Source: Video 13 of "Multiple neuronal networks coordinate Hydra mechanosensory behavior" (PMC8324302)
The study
The authors press on Hydra vulgaris in a microfluidic chamber (about 110 µm tall) with a small air-driven valve, image calcium in neurons or epitheliomuscular cells, and cut away body regions to test their part in spontaneous and touch-evoked contraction.

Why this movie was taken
It is the stimulated headless animal (label "Without Hypostome"); roughly the upper third of the body, with hypostome and tentacles, was cut off 6–12 h before. Endodermal epitheliomuscular cells express GCaMP7b (green, brighter when calcium rises). Wide-field, 4× objective, about 16 Hz, played about 100×; 100 min protocol. The valve (dashed circle, 400 µm across, marked in the first frame) presses at 22 psi, 1 s on, 30 s off, from about 20 to 80 min. Below: stimulation times (gray; vertical lines are valve on) and mean fluorescence of the whole image frame (blue; dashed square is the ROI). The full traces are drawn from the start; a gray vertical bar moves along them. No scale bar or clock; body ends not labelled.

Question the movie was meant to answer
What is the calcium activity of the endodermal epitheliomuscular cells in a headless animal with and without mechanical stimulation?

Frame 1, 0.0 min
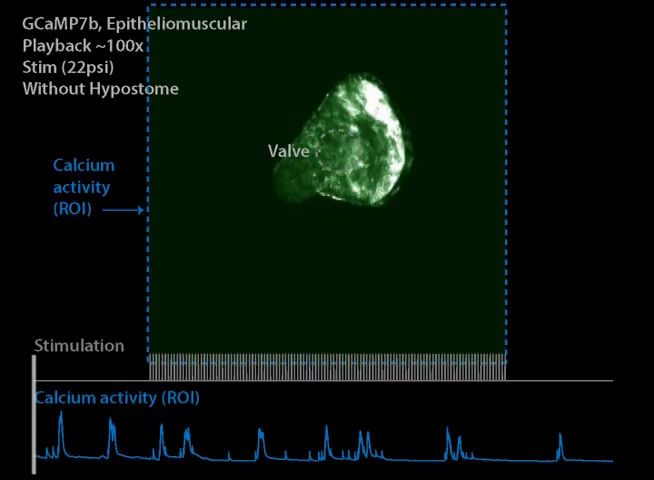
This is the body of a Hydra without its head, a tube of two epithelial sheets on a shared matrix around a gut. Each epithelial cell is also a muscle cell. In Hydra generally, ectodermal fibres run lengthwise and shorten the body, while endodermal fibres run around it and narrow it (PMC10942621). Earlier work shows both layers can become active together in sustained contractions (PMC7452734), driven by a diffuse nerve net with neurons concentrated in the hypostome and near the foot (PMC11452936). GCaMP7b here reports calcium in the endodermal cells only, not in the neurons.

Removing the hypostome takes out one neuron-rich region, so the experiment asks whether the remaining body can still fire its muscle spontaneously, and whether local pressure still recruits it. The valve overlies trunk tissue between mid-body and a dim lobe, and will stay off for about 20 min, giving a spontaneous baseline.

The animal is now between bursts: whole-frame calcium is low at the cursor, with the first large peak drawn nearly 5 min later. The body is compact, roughly three valve widths across. The lobe is probably the foot end: a similar lobe on another headless animal in this study is labelled peduncle. The intense band along one margin, at the broad end opposite the lobe, probably reflects thicker or folded tissue or uneven expression; one frame cannot exclude locally raised calcium.

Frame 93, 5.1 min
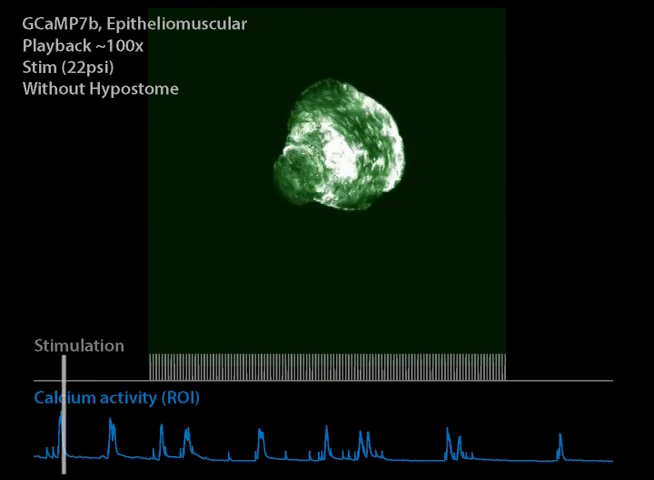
The headless body fires its endodermal muscle without any touch, first as two brief pulses and then as a full burst, all more than 10 min before the first valve press. At 2.2 and again at 3.3 min GCaMP7b jumps across most of the trunk while the lobe stays much dimmer; each pulse is largely over within about 13 s and is followed by a slight shortening. These are single discharges of the sheet rather than local patches.

The burst is larger and longer: between 4.2 and 4.4 min calcium saturates the whole body, broad end and lobe included, and stays there until about 4.9 min. So recruitment now reaches tissue that largely sat out the pulses. This shows that the hypostome is not required for spontaneous endodermal activation. Remaining neurons, perhaps those near the foot, probably trigger it, with gap junctions helping to spread it, but neither is imaged.

By 5.1 min calcium is already falling, though it remains high across much of the body. The main body rounds, the lobe is drawn toward it by roughly a tenth of the earlier length, and their junction tightens, consistent with contraction.

The marginal band dims by 1.7 min and brightens with each pulse, so fixed uneven expression alone cannot explain it; calcium or tissue movement contributes.

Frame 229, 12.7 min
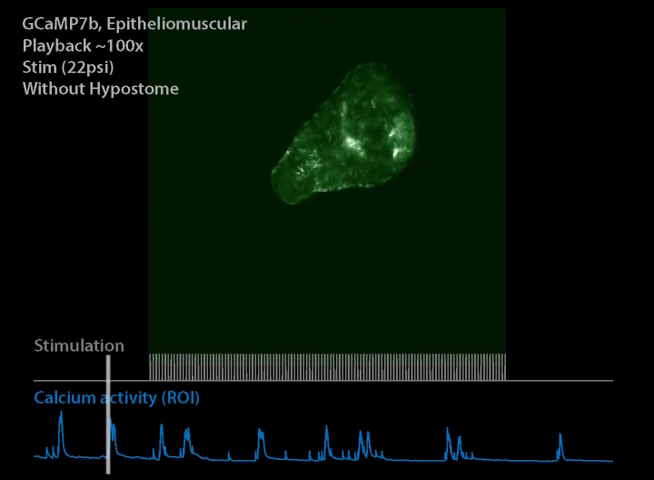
The headless animal relaxes after its first burst and slowly lengthens, still with no valve press. Endodermal calcium drops within about a minute: by 6.4 min the lobe is dim again and the central patch has shrunk, while the trace is almost back to baseline. Shape recovers over several more minutes, as the constriction at the lobe opens and the rounded body becomes pear-shaped. This lag suggests that calcium is cleared quickly and the folded tube then re-extends, probably through muscle relaxation, elastic recoil and fluid pressure in the gut. The smooth continuity of the tapered lobe with the trunk strengthens the guess that it is the foot end.

The broad end opposite stays bright longer. Its marginal band gives way to a partial ring at 10.2 min, then to patches that fade by 12.7 min. This may be local calcium activity near the cut end or tissue unfolding around the lumen; the whole-frame trace barely registers it. The cursor now sits at the foot of the second large burst.

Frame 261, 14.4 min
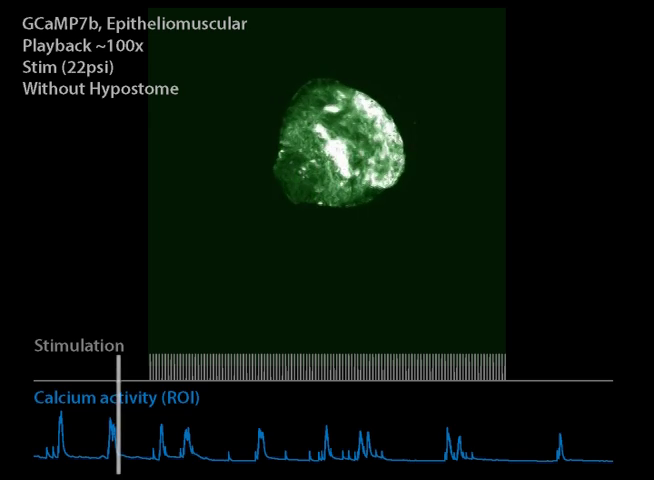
The headless animal fires a second spontaneous burst, at least two calcium pulses within about a minute, still several minutes before the first valve press. At 12.9 min GCaMP7b rises first in the tapered lobe while the trunk is still mostly dim. By 13.3 min the signal has swept through most of the body, although the broad end stays weaker. This order fits a trigger near the foot, where other Hydra work places contraction-burst neurons, if the lobe is indeed the foot end.

The lobe is drawn into the trunk and the body becomes a short dome. The unlabelled ectodermal fibres probably do this shortening, overpowering the circular endodermal muscle activated alongside them. Calcium dips at 13.6 min and surges again at 13.8 min without any re-extension, so the muscle apparently holds its contraction between pulses.

Decay also starts at the lobe, which is dim by 14.2 min, while the centre and broad margin remain bright at 14.4 min, through slower clearance, continued local activity or bunched tissue.

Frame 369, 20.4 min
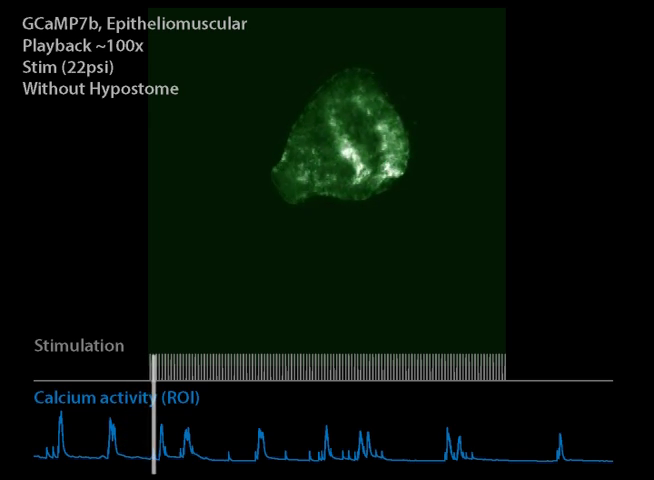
The headless animal recovers from its second burst and enters the stimulation period, with the first press delivered at about 20.1 min. As before, calcium falls ahead of shape: the trace is near baseline by 15.4 min and the central patch has faded by 16.4 min, yet the body stays domed for minutes. It then becomes more angular, and the lobe protrudes clearly again only by 20.4 min.

Weaker, local signals continue between bursts. GCaMP7b brightens on both margins near the lobe at 17.4 min, then in a mid-body stripe from 18.2 min that fades by about 19.6 min. The stripe runs across the presumed body axis, so it may be local activation of circular muscle, though a shifting fold or the gut wall could look similar.

A stronger mid-body stripe builds from 20.2 to 20.4 min, just after the first press. Touch may have evoked it, but a similar stripe came before any press, so a link is unproven. It rises over tens of seconds and stays local, and no whole-body discharge has followed yet.

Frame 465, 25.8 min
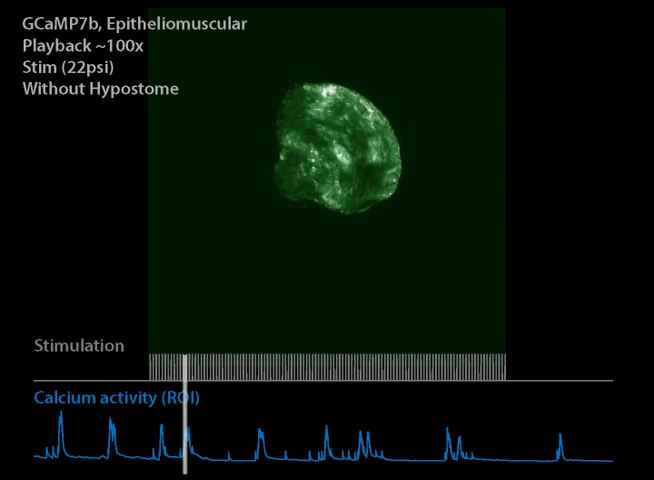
The headless animal fires a brief discharge, its third whole-body burst and a second brief discharge within about five minutes of pressing. At 20.7 min GCaMP7b flashes in the lobe and adjoining trunk and is gone by 20.9 min, and the lobe is pulled in. The flash comes within seconds of the second press, so touch may have evoked this small contraction, though two untouched pulses preceded the first burst. The mid-body stripe persists and has faded by 21.6 min, so it did not grow directly into the burst.

At 21.8 min calcium rises in the lobe and foot half while the broad end is still dim, and it saturates the foot half by 22.0 min. This order fits a trigger near the presumed foot. The rise is first seen about 5 s after the fourth press, but earlier presses did not start a burst and the roughly 9 min since the last one matches the spontaneous interval, so pressure need not have caused it.

The lobe pulls in and is dim by 23.1 min, while a mid-body bar and broad-end patches fade over the next two minutes. The body stays domed despite low calcium. A second flash beside the lobe at 25.3 min, again within seconds of a press, draws the half-emerged lobe back. The cursor now reaches the next burst, only about 4 min later.

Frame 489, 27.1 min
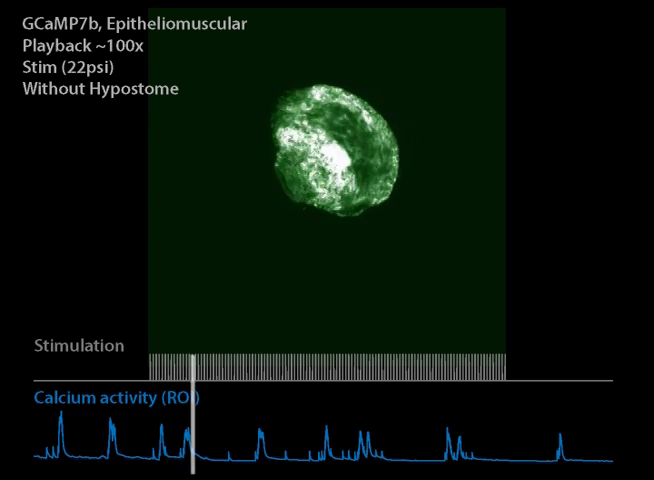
The headless animal fires its fourth whole-body burst before it has re-extended from the third, so endodermal muscle can be recruited again while the body is still contracted. By 26.0 min GCaMP7b has jumped in the presumed foot half, and by 26.2 min the signal reaches mid-body. The broad end brightens less, through weaker recruitment or lower signal from that tissue. This foot-biased start again fits a trigger there, with spread through nerve net, gap junctions or both. The lobe, which had begun to bulge out, is drawn in further, to the shortest length so far, so the contracted body still had some shortening left.

Calcium eases at 26.4 min and surges higher at 26.7 min. These pulses, roughly 30 s apart, resemble the valve rhythm, but the second surge is first seen about 18 s after a press, and the untouched second burst had similar spacing. Intrinsic pacing explains the pair at least as well as touch.

By 27.1 min the lobe side has dimmed while a mid-body band stays high, repeating the earlier decay order and suggesting slower clearance or prolonged activity there.

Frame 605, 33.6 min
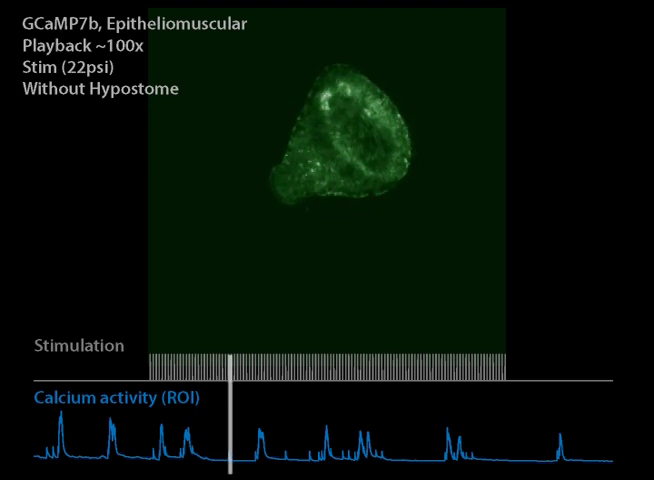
The headless animal recovers from its fourth burst and re-extends while the valve keeps pressing, so about a dozen presses pass without a visible discharge of the sheet. Recruitment evidently depends on the animal's excitability as well as on touch. The next burst is drawn some 4 min ahead, leaving a gap of roughly 12 min, so pressing does not simply shorten the interval between bursts.

Endodermal calcium again clears from the presumed foot half first. At 28.2 min GCaMP7b is concentrated in a sharp band across the mid-body, gone by 29.3 min. Its crosswise course suggests a belt of circular muscle that stays active longest, though bunched tissue could intensify it.

Shape follows: the lobe re-emerges by 30.3 min, sooner than after the second burst, and the trunk becomes triangular. The dim oval with a brighter rim by 32.5 min is probably the gut cavity reopening. A patch on the rim near one broad-end corner brightens from 33.1 min and is fading by 33.6 min, perhaps local activity too weak to spread.

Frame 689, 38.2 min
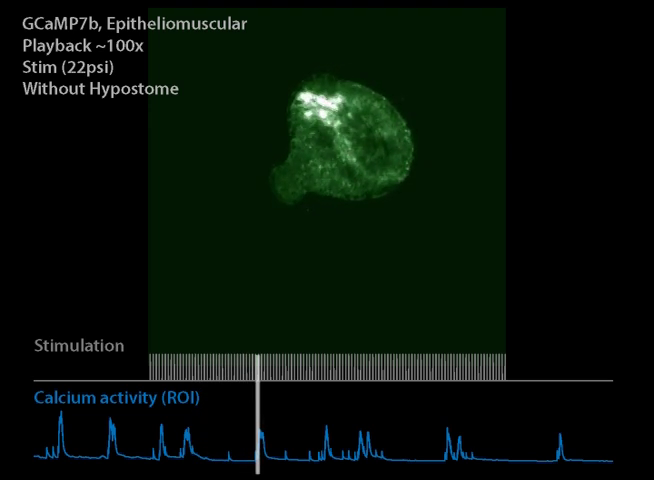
The headless animal gives one brief discharge at the foot end, then passes through local endodermal activity that stays confined until just before its fifth burst. At 33.8 min GCaMP7b flares in the lobe and adjoining trunk, with one spot lasting to 34.0 min, and the lobe is drawn in. It is seen about 8 s after a press, so touch may have evoked it, although the roughly dozen presses before it had no such effect.

The rim of the oval cavity then brightens, peaking at 34.3 min; by 35.1 min it has faded and the cavity is indistinct. Circular muscle around the gut may have briefly squeezed it shut, though refolding could look similar. The stripe forms one side of this rim, so some earlier mid-body "belts" may have been the gut edge.

Patches then shift between one broad-end corner and mid-body while the trace stays near baseline and presses continue, so these cells activate without recruiting the whole sheet.

The same corner lights intensely from about 37.6 min, and by 38.2 min the adjoining broad end has flattened, while overall length has hardly changed. The lobe stays dim, unlike in the foot-biased discharges, so this corner activity looks like a separate, slower local event, though a lead-in to the next burst is possible.

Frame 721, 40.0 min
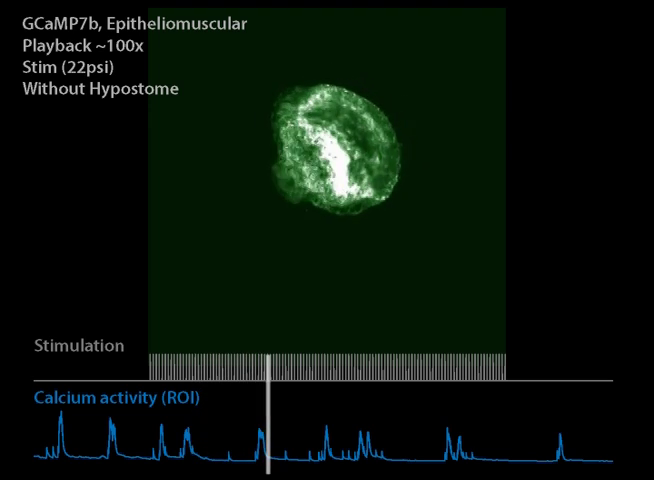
The headless animal fires its fifth whole-body burst. Endodermal activity is still patchy at 38.5 min, when new GCaMP7b patches appear at mid-body and beside the lobe's junction while the corner stays bright. By 38.8 min the presumed foot half is saturated. The early corner activity may have been a separate local event or a lead-in, but the patch near the lobe and the foot-biased burst keep a trigger there plausible. Spread across the sheet takes under about 20 s, too quick here to read its direction.

The lobe is drawn in as calcium surges, probably by ectodermal shortening. High calcium persists through 39.4 min; the trace shows a double peak, which saturation hides in the tissue.

Decay again starts in the foot half, leaving a mid-body band at 40.0 min while the body stays domed. That makes prolonged activity, or doubled tissue along the gut edge, a recurring feature of this region. The corner joined the bright half, so it may be flank rather than broad-end tissue.

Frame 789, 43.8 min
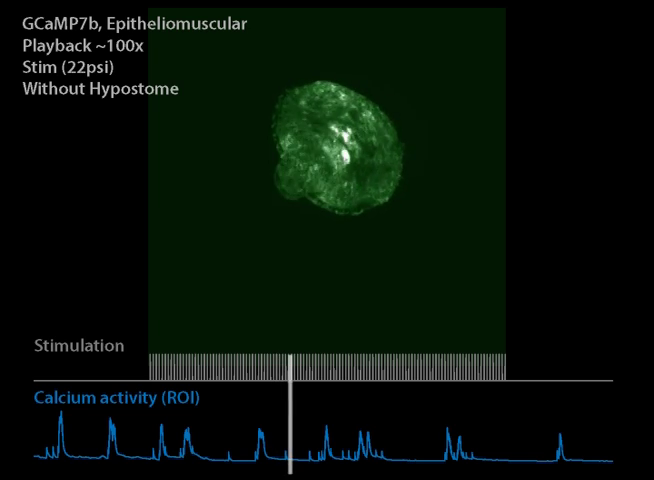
The headless animal clears calcium from its fifth burst while staying contracted, then fires one brief discharge across its presumed foot half. The mid-body band breaks into islands and is almost gone by 43.2 min, several minutes after the foot half dimmed. Because it fades while the outline barely changes, prolonged calcium now explains the band better than doubled tissue alone, although internal folds could loosen unseen. A patch on the flank near the broad end outlasts its surroundings until about 42 min, so cells evidently recover at different rates.

The lobe bulges out again as a dim knob, but the trunk stays domed, so re-extension has only begun.

At 43.6 min GCaMP7b jumps throughout the trunk beside the lobe, making the small spike drawn in the trace, and is back down by 43.8 min; the body shortens slightly. The flash falls within seconds of a press and may be touch-evoked, yet about six earlier presses in this interval evoked none, so the sheet responds to only some of them. At 43.8 min two mid-body patches remain bright, and these decay more slowly than the flash. The next large burst is drawn about 6 min ahead.

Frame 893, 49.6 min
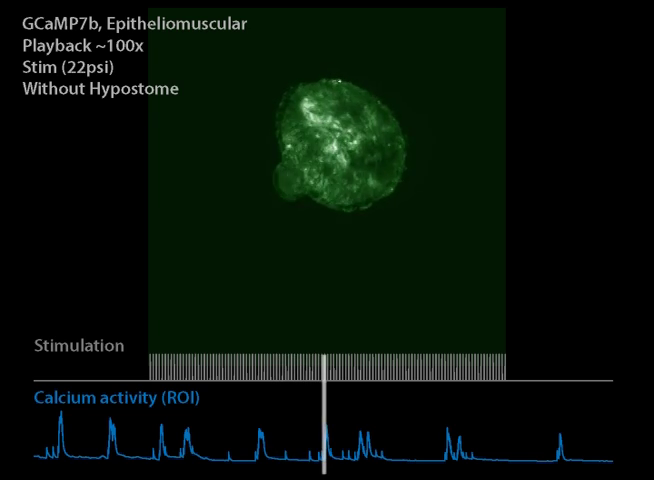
The headless animal partly re-extends from its fifth burst while small groups of endodermal cells stay active, and two brief foot-end discharges interrupt the recovery. The two mid-body patches decay within about two minutes. A compact patch then lights at 45.7 min on the flank corner that was active before the fifth burst. From 46.7 to 48.6 min GCaMP7b forms a streak from that corner across mid-body, perhaps a strip of circular muscle, though the gut edge or a fold could shape it.

Against this slow activity, calcium flares in the trunk beside the lobe at 47.8 min and again at 49.3 min, each gone within about 13 s. The lobe, nearly fully out by 47.6 min, is drawn in after the first flash, and the angular trunk rounds. Each flash appears about 5 s after a press, so both are probably touch-evoked, but roughly nine other presses here have no visible effect. They may also reflect rising excitability before the burst, since similar pulses preceded the untouched first burst.

At 49.6 min the corner and mid-body streak persist while the lobe is dim again. The local streak and the brief foot-end pulses therefore look like two different kinds of activity.

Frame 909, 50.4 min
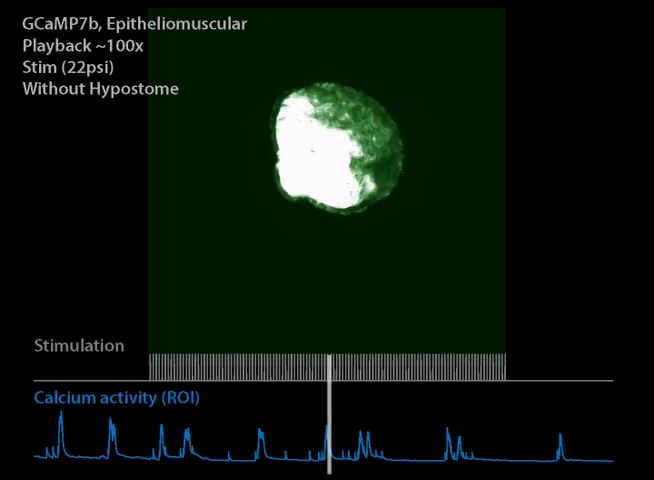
The headless animal fires its sixth burst in two steps: a brief discharge that collapses within seconds, then a much larger one. At 49.7–49.8 min GCaMP7b jumps in the trunk next to the lobe, with a weaker rise in the lobe itself, but the signal falls back by 50.0 min and the lobe stays out. By 50.4 min the presumed foot half is saturated and the lobe has been drawn in, while the broad end stays much dimmer. The first pulse was probably too brief or too restricted to drive sustained shortening.

Both steps favour the foot half, which fits a trigger near the foot. The flank corner and mid-body streak persist between the pulses, suggesting a slower, local activity distinct from the fast discharge.

The prepulse coincides with a press: in the same frame the body outline is pushed outward, then returns. Together with the two foot-end flashes of the previous two minutes, each within seconds of a press, this makes touch a likely trigger of the brief pulses. The larger discharge is first seen about 9 s after the next press, so touch may have started it too, or the sheet may simply have been ready to fire.

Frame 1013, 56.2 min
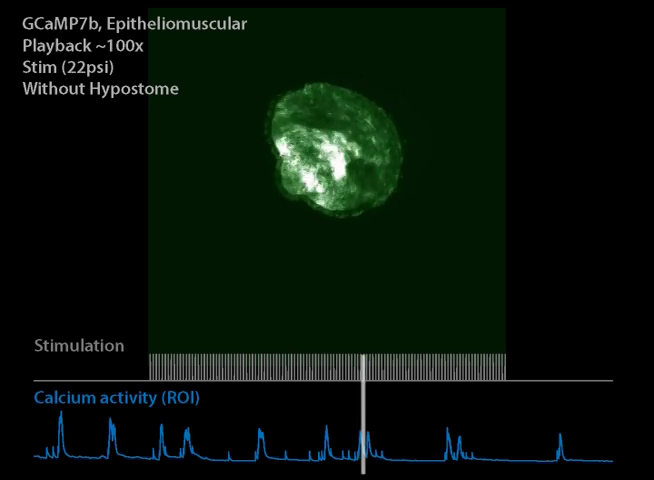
The headless animal clears its sixth burst through a series of brief repeat discharges and, without re-extending, begins its next burst near the presumed foot. A strong re-brightening at 51.3 min interrupts the decay. GCaMP7b then falls first in the lobe and adjoining trunk, leaving at 52.4 min a crosswise band that follows the streak seen before the burst and is nearly gone by 55.3 min.

Meanwhile the foot half flashes strongly at 54.4 min and more weakly at 53.6 and 55.6 min, each time for less than about 13 s. All three, and the 51.3 min surge, fall within 9 s after a press, so touch probably evokes single pulses when the sheet is excitable. Most presses still evoke none: at 52.9 min a press visibly displaces the body without any calcium rise, so the flashes are not just an effect of the tissue being squeezed. The repeated pulses probably help keep the trunk domed and stall the lobe's re-emergence.

By 56.2 min calcium has risen beside the lobe's junction and at mid-body, and weakly in the lobe, while the broad end and former flank corner stay dim. Corner activity is therefore not an essential lead-in. Only about 6 min separate these bursts, against 12 min earlier under the same pressing, so touch does not set a fixed burst rhythm.

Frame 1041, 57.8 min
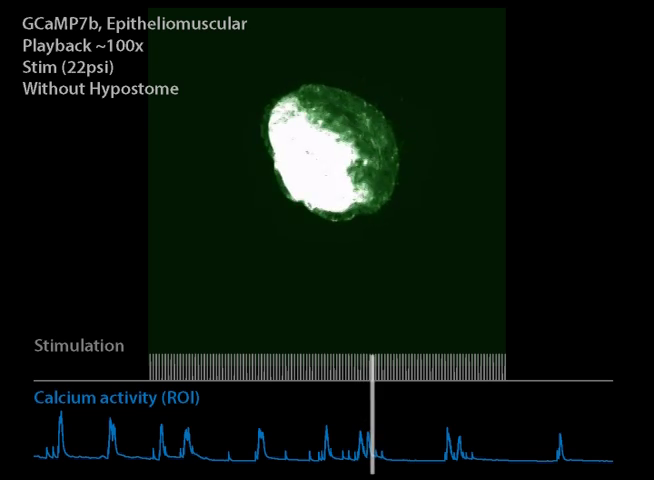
The headless animal fires its seventh burst as two separate endodermal discharges about 1.3 min apart, while the trunk stays domed. GCaMP7b climbs to saturation in the presumed foot half by 56.5 min, so the 56.2 min snapshot caught the rise. The signal then falls to a thin mid-body band by 57.5 min and saturates again by 57.8 min. That second rise takes under about 20 s, so the muscle is excitable again before its calcium has fully cleared. The lobe reappears faintly between discharges and is drawn in at each, consistent with brief partial relaxation.

Both discharges stop at nearly the same mid-body border, leaving the broad end dim. The first two bursts lit the broad end almost as strongly as the foot half, so a fixed difference in expression cannot explain the border; the tissue near the presumed cut has lost signal or recruitment since then. The lingering band lies along this border.

Three presses fall between the two peaks, so touch might trigger the second discharge, but it does not evoke one each time.

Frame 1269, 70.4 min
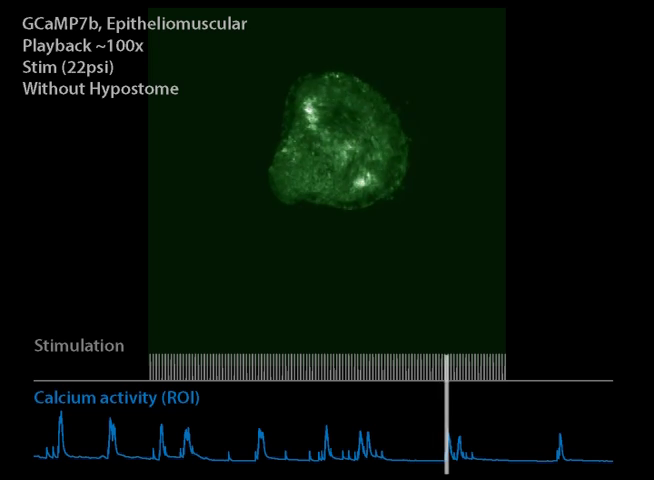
The headless animal clears its seventh burst with one last brief pulse, re-extends and then goes about 13 min without a whole-body contraction, although roughly two dozen presses are delivered. That is at least as long as its untouched intervals, so pressing at this strength does not pace the bursts.

Calcium leaves the presumed foot half first, but re-brightens there at 60.2 min for less than about 13 s, a few seconds after a press. After that, about 20 presses in 10 min evoke no visible pulse, so the sheet's readiness to answer touch comes and goes. At 59.9 min GCaMP7b is high in the mid-body band, which is nearly gone by 62.0 min. The lobe is out again by 64.1 min and the outline then barely changes.

Fresh local activity follows: a flank patch at the end of the old band, almost dark at 64.1 min, lights by about 66 min. A second patch on the opposite flank strengthens through 70.4 min. They may be circular muscle cells, or tissue bunched along the gut edge, active without recruiting the sheet.

The eighth burst is at the cursor though not yet visible in the tissue. No brief pulses have preceded it for 10 min, so such pulses are not a necessary prelude to a burst.

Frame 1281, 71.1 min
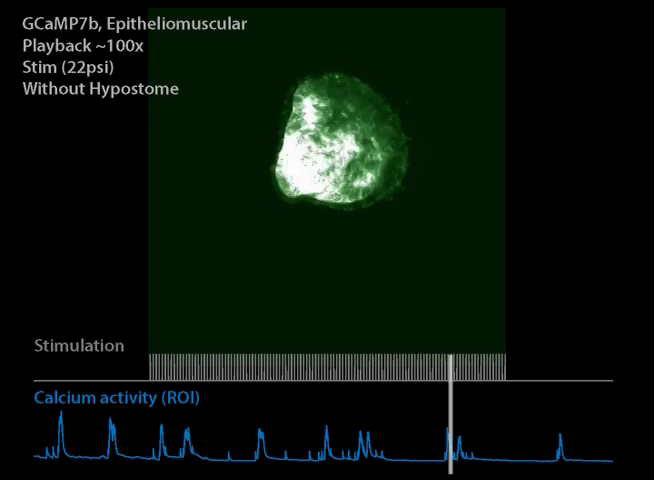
The headless animal's endodermal sheet discharges again after about 13 min without a burst, opening its eighth. The presumed foot half stays dim through 70.9 min, then its GCaMP7b is close to saturation by 71.1 min. So abrupt a rise, under about 13 s across hundreds of micrometres, suggests fast neural or electrical recruitment rather than slow cell-to-cell diffusion of a messenger.

The local flank patches do not grow into the discharge, which appears mainly in tissue that was dim. This strengthens the case for separate local activity and a foot-end trigger. In other work a foot motor circuit fires before the body circuit at the start of a contraction burst (PMC8144215). Spread again weakens near mid-body, extending furthest along one flank and leaving the broad end dim.

The lobe pulls in slightly, so shortening has begun. A press falls within seconds of this discharge, as it did for the brief pulses at 54.4 and 60.2 min. Touch may therefore have released it, but about 20 presses just before it did nothing, so the sheet must first have become excitable.

